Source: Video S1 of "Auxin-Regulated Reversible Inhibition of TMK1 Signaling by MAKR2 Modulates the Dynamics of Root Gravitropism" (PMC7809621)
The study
The authors raise or lower the level of MAKR2, a membrane-associated protein, in Arabidopsis seedlings and examine how roots reorient to gravity and how PIN2, a carrier that exports the hormone auxin from cells, behaves.

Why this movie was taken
To compare PIN2 in a wild-type root (WT, top at the start) and a root overexpressing MAKR2 fused to red mCherry (MAKR2-Ox1, bottom at the start). Both carry PIN2prom::PIN2-GFP; only GFP fluorescence is shown, in pseudocolour (no colour scale given; brighter colours presumably mean more signal). Seedlings were 5 days old. The plate was turned by 90° and filmed on a vertically mounted fluorescence stereomicroscope, one image every 5 min for 6 h; the printed clock runs from 0 to 360 min. Root tips point left at the start. Gravity is presumably towards the bottom of the frame (not marked). The labels stay in place while the roots grow. No scale bar.

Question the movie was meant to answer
How do root direction and PIN2-GFP signal on the upper and lower sides of each root behave over time after turning, and does extra MAKR2 make any difference?

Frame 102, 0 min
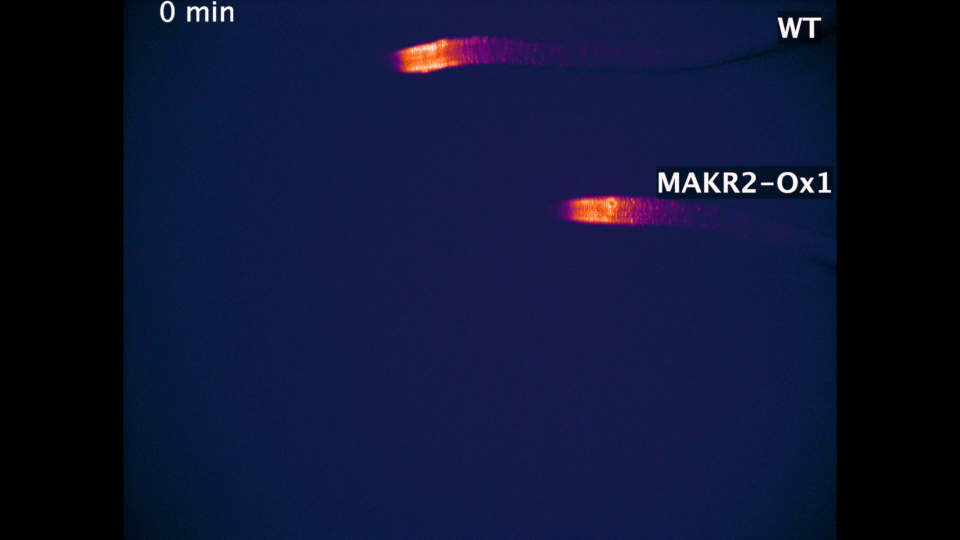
Each root tip is a gravity sensor coupled to a growth motor. From other work, starch-filled statoliths in the columella settle onto the new lower side after turning, and auxin is redirected toward that flank. PIN2, in the epidermis, lateral root cap and cortex, carries auxin back from the tip to the elongation zone. There, extra auxin slows elongation of the lower cells, so the faster upper side bends the root downward. PIN2 itself becomes transiently more abundant on the lower side: in one study the difference was visible at 90 and 150 min and gone later (PMC6892858). It is usually thought to steepen the auxin difference (PMC7601833), although simulations in the former study suggest it dampens it. The experiment asks whether extra MAKR2 changes the timing or strength of this loop.

At time zero, both roots lie near horizontal. PIN2-GFP is strongest in the young cells just behind the tip, probably the meristem, and drops sharply where cells enter elongation; the extreme tip is nearly dark, as expected for a columella that lacks PIN2. Neither root shows a marked upper-lower difference, so PIN2 is still roughly balanced. The small bright ring on the MAKR2-Ox1 root is too local to count as asymmetry. The wild-type tip already dips by about 10–13°, either from earlier waviness or from a response begun during mounting, so its later bending must be judged against this starting angle.

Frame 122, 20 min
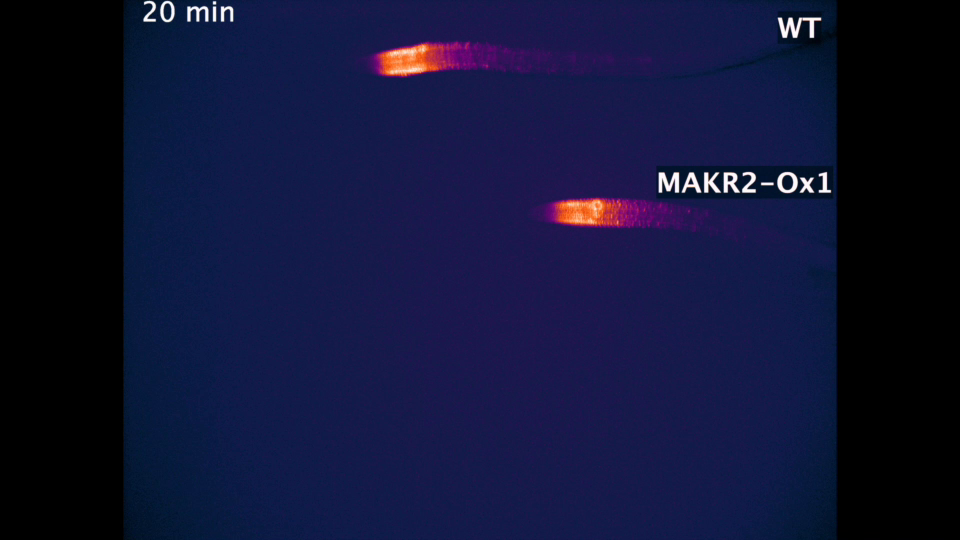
Both roots are still elongating with no downward gravity response yet in their shape. The MAKR2-Ox1 tip advances about 70% as far as wild type, so growth already differs between these two roots. In MAKR2-Ox1 the bright ring travels with the tip at an almost constant distance from it, so the meristem is being carried forward intact, most likely by cells lengthening behind it, although some sliding of the whole seedling may add to this.

The wild-type meristem actually loses about 3° of its starting dip, the opposite of a gravity response. Its older part sinks over the same interval, which would tip the end of the root upward, so this is probably mostly passive; an earlier curve relaxing as cells elongate could contribute. MAKR2-Ox1 stays close to horizontal.

PIN2-GFP remains strong on both flanks of each meristem. In other work, statoliths settle and auxin shifts within minutes, so sensing is probably under way unseen, while a PIN2 difference between flanks generally takes longer to show. Neither root shows a clear PIN2 imbalance so far.

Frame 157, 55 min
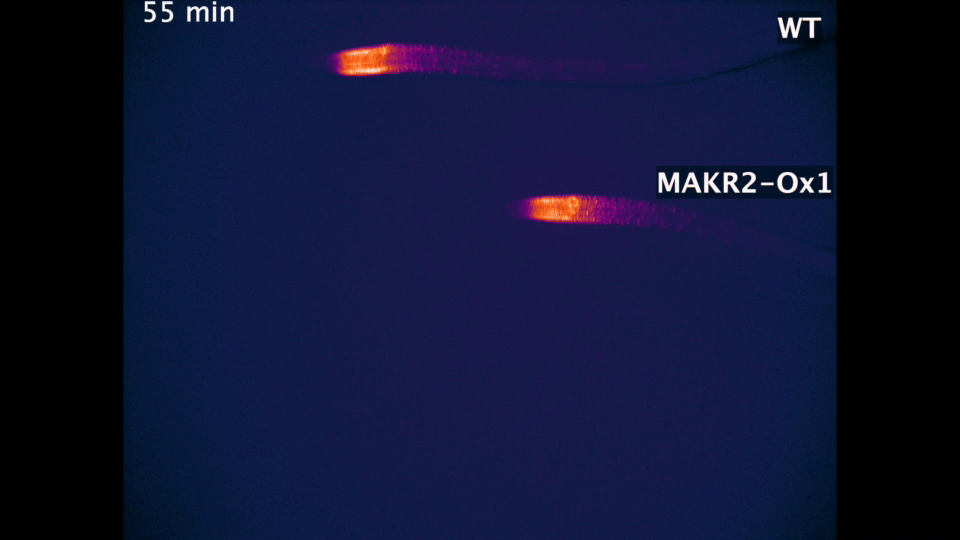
Both roots are elongating but still not turning downward, nearly an hour after reorientation. The MAKR2-Ox1 tip advances about 60% as far as the wild-type tip. The ring on MAKR2-Ox1 advances about as far as its tip, so that root still lengthens mainly behind the meristem. One root per genotype cannot tell whether extra MAKR2 slows elongation.

The wild-type meristem loses dip again, from roughly 10° to 6°, so it has straightened toward horizontal rather than bent. Its older region keeps sinking, which tilts the end of the root upward, and the curve behind the meristem also relaxes a little. MAKR2-Ox1 rises slightly, probably because cells elongating in its up-sloping older region push the tip along that line. The upper flank has therefore not visibly outgrown the lower in either root.

PIN2-GFP changes before the shape does: in the wild-type meristem the lower flank goes from about level with the upper to roughly a tenth brighter, as a continuous strip, while the upper flank stays well labelled. This could be early PIN2 retention on the side receiving more auxin, although a slow axial turn of the root could look similar. MAKR2-Ox1 keeps a slightly brighter upper flank.

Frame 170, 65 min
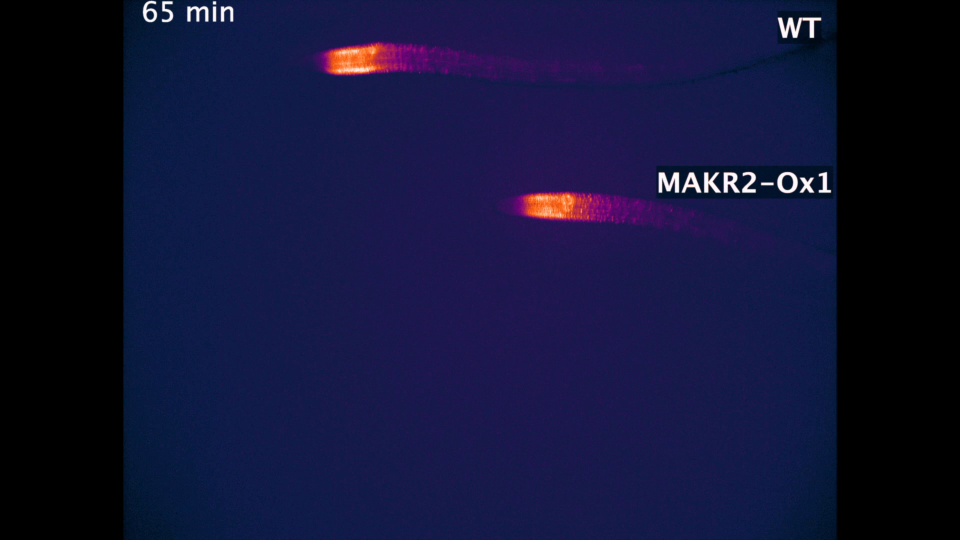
Both roots are still in the lag before visible bending: their cells keep elongating, but the two flanks still lengthen almost equally. The wild-type tip advances again by roughly one and a half times as much as MAKR2-Ox1, keeping its shallow dip. The MAKR2-Ox1 meristem, with its ring, is carried forward and slightly upward, so its older, sloping region still seems to set its path.

PIN2-GFP along the lower flank of the wild-type meristem stands out a little more as a continuous strip. This persists through the interval and could mean that PIN2 is beginning to be kept preferentially on the side receiving more auxin. The change is small, however, the upper flank remains well labelled, and slight root rotation or a focus shift could produce it. MAKR2-Ox1 shows no comparably sharp lower strip, but its signal is patchy. A genotype difference in PIN2 balance is therefore possible, not established.

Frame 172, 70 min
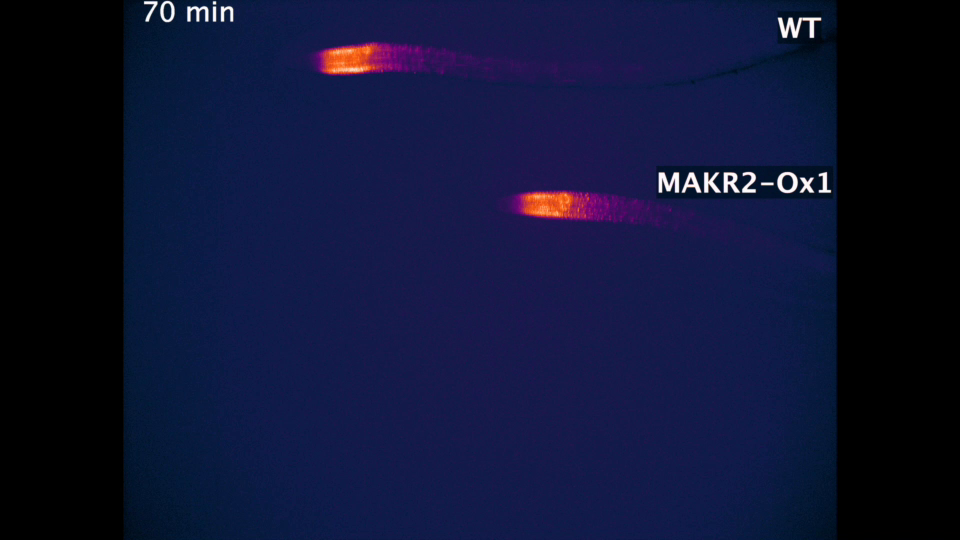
Both roots are still in the lag before bending: elongating cells push each tip forward, but the upper flank has not visibly outgrown the lower. The wild-type tip advances a little further than MAKR2-Ox1 and keeps its shallow dip, while the MAKR2-Ox1 meristem and its ring again move forward and very slightly upward. Five minutes is too short to compare growth rates.

PIN2-GFP looks slightly weaker in both roots, but the empty background dims too, so this is an imaging fluctuation rather than PIN2 loss. Within the wild-type meristem, the lower strip still stands out from the tissue beside it despite the dimming. That modestly supports a real difference within the root, though the upper flank remains well labelled and a slight tilt of the root could still explain it. MAKR2-Ox1 keeps signal on both flanks. If PIN2 is being redistributed, it has not yet produced visible differential growth.

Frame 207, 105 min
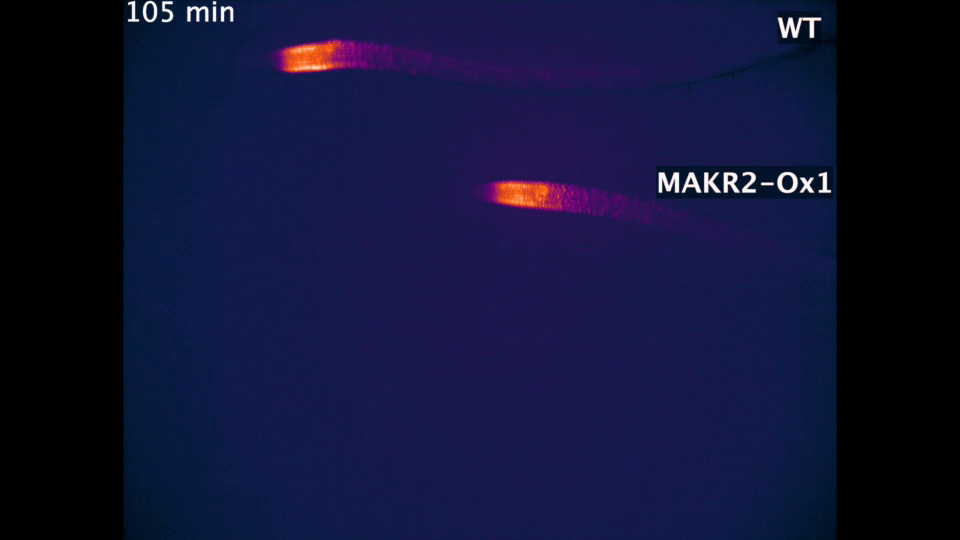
The wild-type root may be at the start of its gravity response, while MAKR2-Ox1 still shows no downward turn. Wild-type cells keep elongating steadily, but the tip gains almost no height although the root behind it slopes up toward it. The meristem's dip, which had been shrinking since the start, has stopped shrinking and deepens by at most a degree or so; the arch where cells enter elongation is slightly more pronounced, as expected if upper cells there are beginning to outgrow lower ones. The older root is still sinking, which would tilt the tip up, so halting that tilt already suggests some downward curvature. The change is close to measurement error, so onset is provisional.

MAKR2-Ox1 advances roughly three-quarters as far, and its meristem tilts about 3° further upward along the line of its older region, so its flanks show no new growth difference.

The wild-type lower strip of PIN2-GFP has strengthened slightly, to roughly 15% brighter than the upper flank, making chance flicker unlikely, though a slow axial turn of the root remains possible. The upper flank is still well labelled, so any bending begins with a modest lower bias rather than obvious PIN2 loss above. MAKR2-Ox1 is nearly balanced; whether extra MAKR2 delays the response is still open.

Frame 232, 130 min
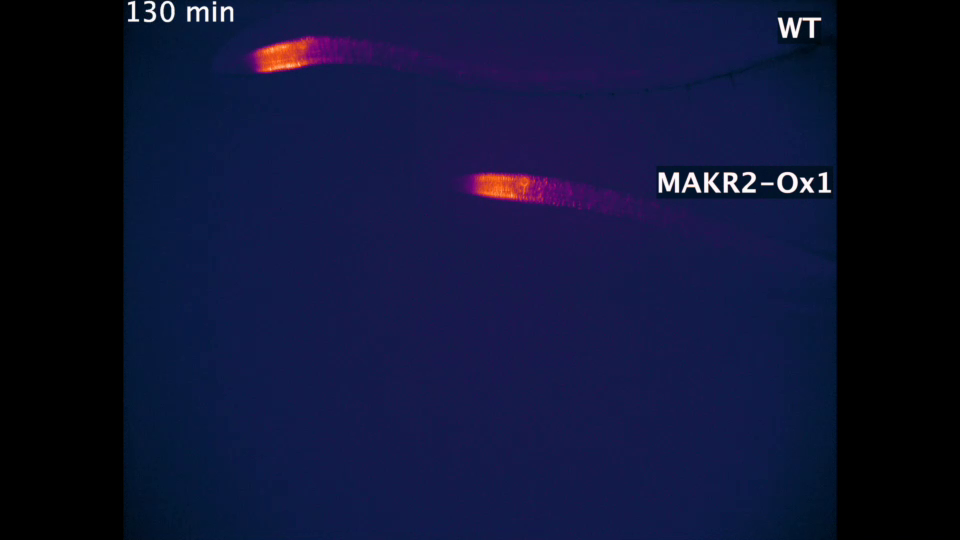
The wild-type root now appears to be in an early gravity response: the meristem dips roughly five degrees more while the shoulder behind it rises, so curvature is building where cells enter elongation. Upper cells there are probably outgrowing lower ones. The older root sinks slightly, but that would tilt the tip region up rather than down, so it does not explain the turn. The tip still gains almost no depth because the up-sloping elongation zone keeps carrying it forward and up.

MAKR2-Ox1 elongates about 85% as far over this interval, narrowing the earlier growth gap. Its meristem and ring still climb with little change in angle, so its lack of a downward turn is not simply stalled growth.

The wild-type lower PIN2-GFP strip persists beneath a still well-labelled upper flank, which fits a modest auxin difference initiating bending before marked PIN2 loss. MAKR2-Ox1 shows no comparably strong strip. Extra MAKR2 may delay the response, but starting angles differ and each genotype has one root.

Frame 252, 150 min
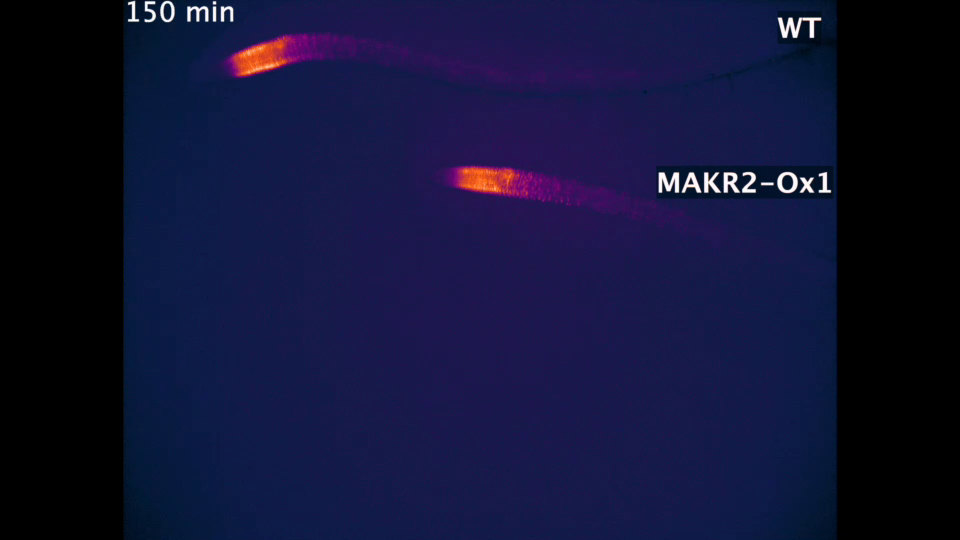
The wild-type root is now turning downward, and for the first time since bending began its tip clearly loses height while still moving forward. Its meristem steepens by roughly another five degrees, while the shoulder where cells enter elongation stays high. This strengthens the case that upper cells there are outgrowing lower ones, swinging the meristem down faster than the up-sloping region behind can lift it.

MAKR2-Ox1 advances about three-quarters as far but still climbs. Its meristem keeps nearly the same angle, slightly flatter than the older root behind it, so a weak response cannot be excluded, but no new bending shows.

PIN2-GFP still forms a strong lower strip in the wild-type meristem with the upper flank well labelled; bending therefore proceeds without obvious upper-side PIN2 loss, probably driven by a modest auxin difference. MAKR2-Ox1 retains both flanks without a comparable strip. The widening difference in direction fits a delayed response with extra MAKR2, though these remain single roots with different starting angles.

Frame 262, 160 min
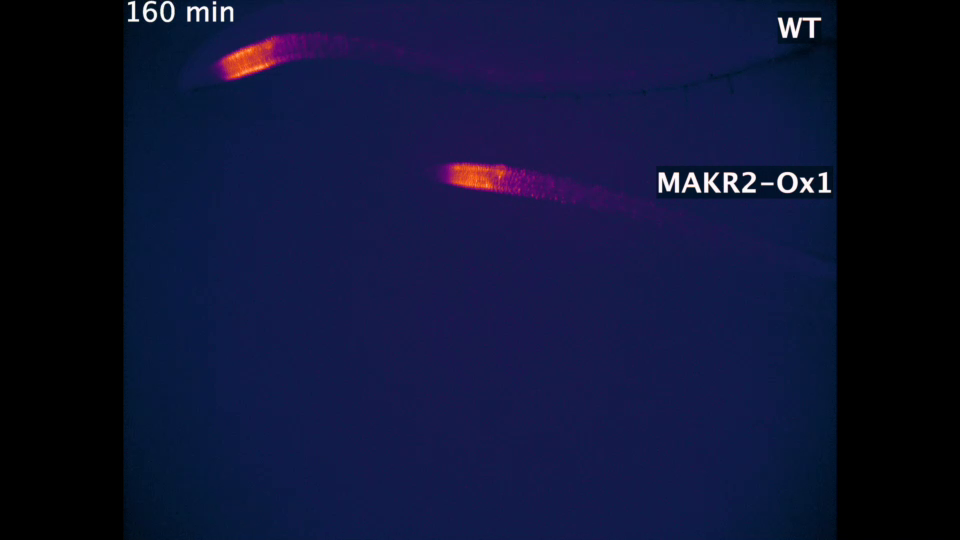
The wild-type root keeps turning downward, so the tip's loss of height at 150 min was the start of a sustained bend. Its meristem moves forward and down again and steepens by a few more degrees, while the shoulder behind it stays high. Cells entering elongation on the upper side are probably still outgrowing those below, and the rigid-looking meristem is swung round by that curvature rather than bending itself.

MAKR2-Ox1 elongates about four-fifths as far over these ten minutes, yet its tip still climbs and its meristem angle barely changes. Its growth motor is running without a visible difference between flanks, so slower elongation alone does not readily explain the missing turn.

In the wild type, the lower PIN2-GFP strip is less striking than before. Signal and background dim together in both roots, which accounts for much of this, but the lower-to-upper contrast within the root has also eased since the bend began, to roughly a tenth. The upper flank remains labelled, and MAKR2-Ox1 keeps both flanks. Bending is thus progressing without obvious upper-side PIN2 depletion.

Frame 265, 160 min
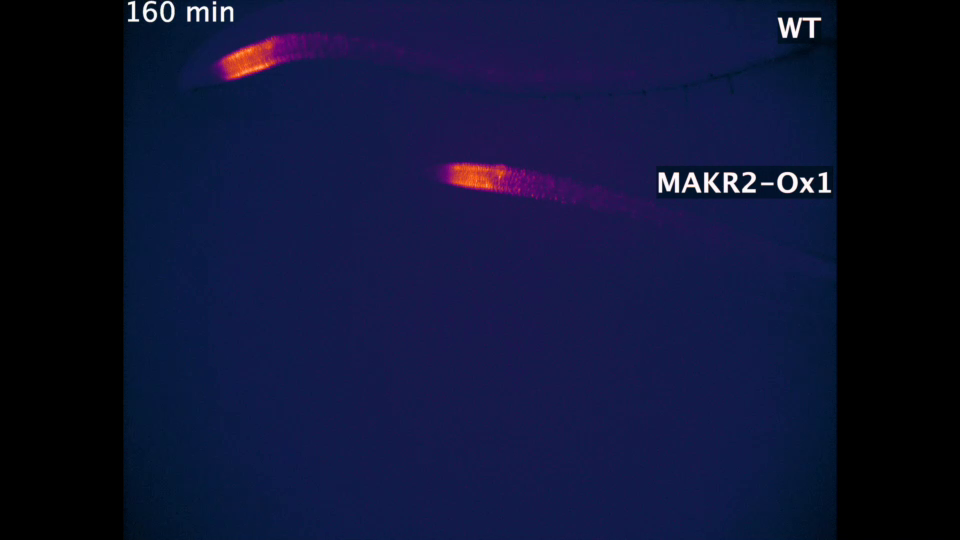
Neither root has moved on: the clock still reads 160 min and both tips, the wild-type bend and the MAKR2-Ox1 ring are unchanged, so this is the same time point held on screen. It shows neither a pause in growth nor a stable PIN2 level, and the faint differences in PIN2-GFP are no larger than image noise.

The held view does call for one caution about the last note. The MAKR2-Ox1 meristem lies flatter than the up-sloping root behind it, a gentle curve in the downward sense, so saying its flanks grow without a visible difference was too firm. A weak response could be hidden there, or the curve could be left over from earlier growth; only later change in the meristem's angle can separate these.

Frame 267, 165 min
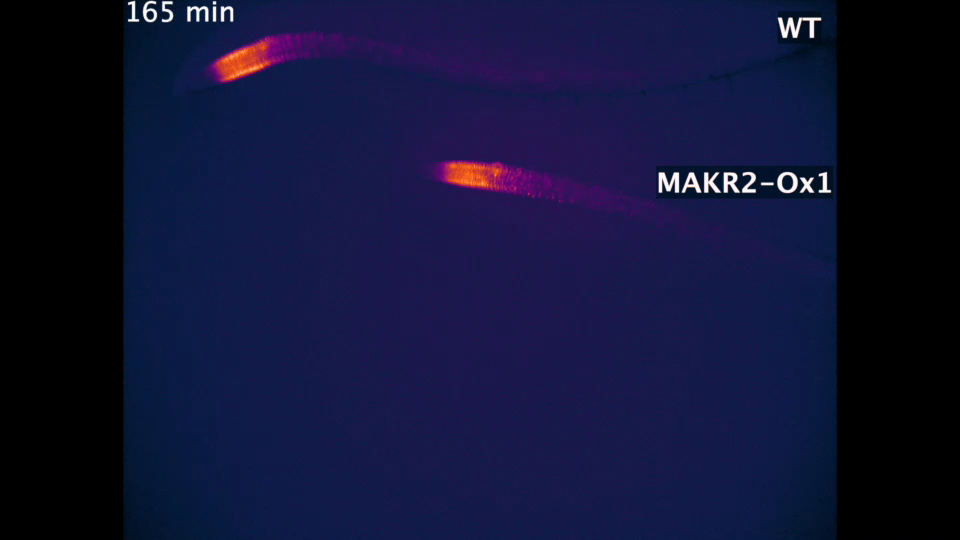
The wild-type root is still bending downward: its meristem moves forward and slightly down while the shoulder behind it stays high. Any further steepening over these five minutes is too small to measure securely. Continued faster elongation on the upper side, where cells leave the meristem, is the likely driver, with auxin probably restraining the lower cells.

MAKR2-Ox1 advances roughly four-fifths as far. Its tip and ring climb together and its meristem keeps nearly the same angle, so the gentle curve behind the meristem gains no visible strength. This leans slightly toward that curve being left over from earlier growth, although one interval cannot exclude a slow response. The ring now lies right at the upper margin of the root, so the cell carrying it probably sits on the surface.

In the wild type, the lower PIN2-GFP strip is easier to see against a brighter view, but it is not regaining strength: it remains less than a tenth brighter than the upper flank. The upper flank remains labelled, and MAKR2-Ox1 still shows signal on both flanks without an equally sharp strip. The two roots therefore differ more clearly in direction than in PIN2 balance.

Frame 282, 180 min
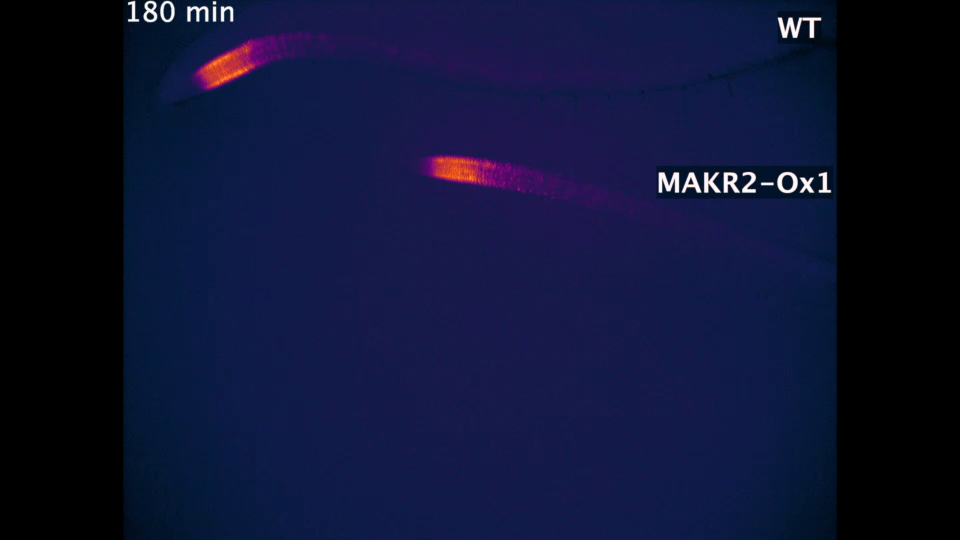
The wild-type root is turning further downward: its tip moves forward and down together, and over 15 minutes the meristem steepens by about five degrees. The shoulder behind it stays high, so upper cells entering elongation are probably still outgrowing the lower ones, where auxin is expected to restrain growth.

MAKR2-Ox1 advances roughly four-fifths as far, but still climbs, with its meristem angle nearly unchanged. The gentle curve behind the meristem gains at most a degree, so a very slow response is possible but not shown.

PIN2-GFP keeps only a faint lower bias in the wild type, with a well-labelled upper flank, so bending continues without obvious upper-side loss. In MAKR2-Ox1 the ring bulges beyond the upper outline of the root at 170–175 min and is gone by 180 min, as if an outer cell, probably of the lateral root cap, peeled away. With it gone, the lower flank looks about a tenth brighter than the upper. Some of that change is simply the lost cell's signal, so it is only a possible late PIN2 bias in this root.

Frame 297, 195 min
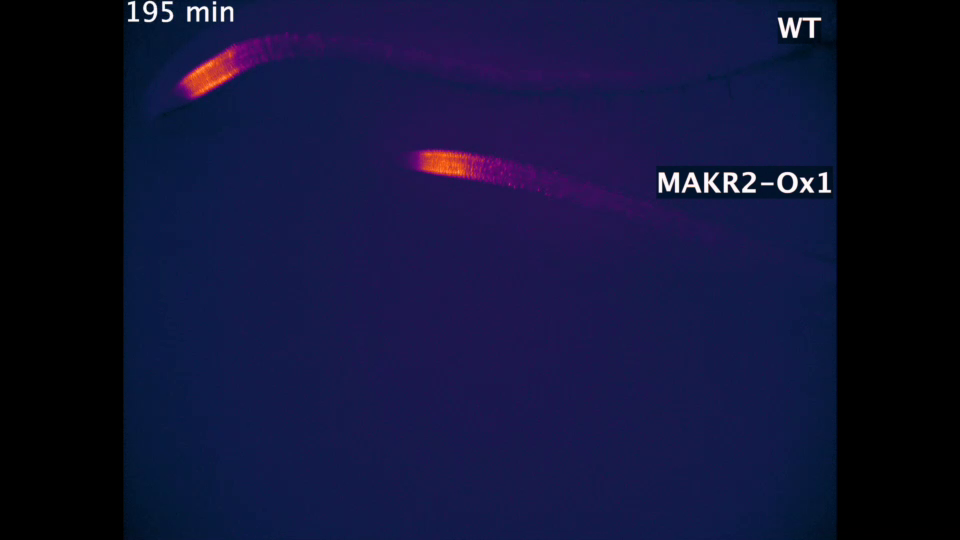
The wild-type root continues its gravity response: its tip moves forward and more steeply down, and the meristem tilts by roughly another five degrees while the shoulder behind it stays high. The tilt builds gradually across these 15 minutes, as expected if upper cells entering elongation keep outgrowing auxin-restrained lower ones.

MAKR2-Ox1 advances a little over three-quarters as far, so its growth motor is clearly working, yet its tip still climbs. Its meristem holds its angle while the root behind it slopes up about a degree more, which could mark the first trace of a response, but this is too close to measurement error to call bending.

PIN2-GFP still marks both flanks of the wild-type meristem. The lower bias has almost gone and the upper flank carries a distinct bright line, so steepening is accompanied by fading, not growing, PIN2 asymmetry. MAKR2-Ox1 now has the opposite trend, with its lower flank about a tenth brighter than the upper. Its ring has not returned, as expected if that outer cell was shed, so part of this bias may still be the missing upper signal.

